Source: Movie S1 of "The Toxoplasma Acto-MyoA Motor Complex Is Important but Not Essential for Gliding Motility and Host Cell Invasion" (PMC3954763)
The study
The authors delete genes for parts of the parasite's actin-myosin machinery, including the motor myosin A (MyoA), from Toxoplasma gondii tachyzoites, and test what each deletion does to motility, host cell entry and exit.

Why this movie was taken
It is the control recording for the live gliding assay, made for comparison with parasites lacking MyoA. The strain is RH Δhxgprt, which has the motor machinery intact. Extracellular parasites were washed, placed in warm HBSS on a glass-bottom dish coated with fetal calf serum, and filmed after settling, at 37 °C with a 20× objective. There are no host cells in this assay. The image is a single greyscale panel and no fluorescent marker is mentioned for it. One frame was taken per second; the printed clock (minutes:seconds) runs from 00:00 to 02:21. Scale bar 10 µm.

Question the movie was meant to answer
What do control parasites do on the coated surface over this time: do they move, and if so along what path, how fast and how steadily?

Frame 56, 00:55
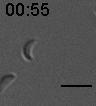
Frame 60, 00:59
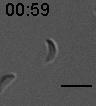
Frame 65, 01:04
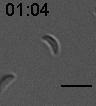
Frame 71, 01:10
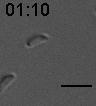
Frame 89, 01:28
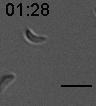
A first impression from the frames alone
Circular gliding ends in a near-in-place flip that reverses the concave side. The crescent is curved at 01:08, flatter at 01:10, and has its concave side facing the opposite way by 01:12. It is settled in that mirror posture by 01:16. The per-second notes put the front sweep at about 4 µm and the rear shift at only about 1 µm, so the cell seems to pivot about a held rear. Established knowledge: tachyzoites roll about their curved axis during helical gliding. Inference: this may be an aborted switch from circular to helical gliding, with the rear still anchored while the front is released. The background mentions no flip. Two-dimensional images do not fully exclude an active bend in the opposite direction.

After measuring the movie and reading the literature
Gliding parasite flips onto other side, then stops
In the one control parasite filmed, after about four counterclockwise circles the crescent looked straight for a moment, swung its front end while its rear moved much less, ended with its hollow side facing the other way, and did not glide again for the remaining 67 seconds.

This is one event in one wild-type cell. The tests that would settle its mechanism (3D imaging, surface contact, an apical marker, more cells) cannot be run on these movies.

A Toxoplasma tachyzoite is a stiff crescent. On one side it glides counterclockwise in circles; contact on the other starts helical gliding. Which side is down therefore matters.

The change of side is real. From frame 18 to 61 the cell makes about 4.3 counterclockwise turns of radius 3.5-3.9 µm, hollow side inward. Its bend then falls from 0.041 per µm (frame 69) through 0.001 (72) to -0.058 (73), and stays reversed to the end. Earlier frames at the same body angle show 0.048-0.058, so shading is not the cause. A neighbouring cell stays in register.

The pivot is only half right. In frames 72-75 the front moves 4.5 µm, the rear 1.5 µm. In frames 69-72, while the cell flattens, the rear moves 1.9 and the front 1.7 µm. A rear anchored throughout is not supported.

The arrest stands out within this cell: gliding resumed after 4 of 4 pauses on the original side, and did not resume in 67 s on the reversed side. The last of those pauses came just before the flip, so failing propulsion may have caused both.

The simplest reading is a roll about the long axis. The reversed bend is of similar size, the projection passes through straight, and the length does not grow. An in-plane bend would lengthen the chord only about 4%, below precision here, so it is not excluded. The reversed bend also weakens slowly from -0.062 to -0.046, through tilt, focus or shape change; this is unexplained.

An aborted switch to helical gliding remains possible. The published helical cycle includes this step: the apical end lifts and the cell flips onto its left side. No helical advance follows here, and a cell that lost adhesion and toppled would look the same.

No completed flip is seen in sampled frames of the myoA and gap45 knockout movies (0 of 2 cells); gap45 ends nearly straight in its last frame, undecided. This says nothing about frequency or about the role of either gene.

The source paper calls the movie circular gliding and plots trails, displacement and speed; its gliding figures (2, 4, 5, 6) show no posture. The nearest opened paper is PMC3906025; new here is only the timing, straight after circles and before arrest. The original 1999 study could not be read. Verdict: a real event of a known kind.

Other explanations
(1) Active in-plane bend the other way: end identities are kept and the bend passes through zero as predicted; a fixed crescent shape (established knowledge) and a reversed bend of similar size lasting over 65 s speak against. The expected lengthening of about 4% is below precision, so it is not excluded by measurement; the slow drift of the bend is mildly in its favour. About 10%. (2) Ends exchange places: largest per-frame end step during the reversal is 2.6 µm on a 7.5-8.3 µm cell; about 1%. (3) Passive topple after loss of adhesion rather than a motor-driven flip: same images; about 40% within the roll reading, helped by the rear's movement in frames 69-72. (4) Aborted twirl: would shorten the projection; end-to-end stays 8.2-8.3 µm in frames 70-73; about 3%. (5) Drift, shading or splice: rejected by neighbour registration, orientation-matched frames and frame differences; about 1%.

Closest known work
PMC3906025 (opened at passages): nearest. Citing earlier live videomicroscopy, it describes helical gliding as a 180-degree rotation about the curved long axis, after which the apical end lifts off and the cell flips back onto its left side; circular gliding is counterclockwise on the side. Same: roll, front end moving, change of side. Left as new: the flip follows a circular run directly and arrest follows, seen in 1 cell. PMC11631758 (opened at passages): contact side is linked to mode, and one cell can switch modes (patch to helical to twirling); a flip out of circular gliding into arrest is not in the passages read. PMC5242020 (opened at passages): circular and helical gliding measured in the same kind of assay; no flip in the passages returned. The original Hakansson 1999 paper was not found (the id tried in a check was from memory and may be wrong), so it may already show this transition.

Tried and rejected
Automatic signed-curvature tracking of S2 and S6 gave sign changes; viewed frames put these down to debris touching the cell (S2) and to swapped ends and the masked scale bar or low resolution (S6), so absence there rests on sampled frames by eye. Length and gradient sharpness as tests of roll against in-plane bend: not decisive. 'Rear held throughout the flip': rejected by end tracks of frames 69-72.

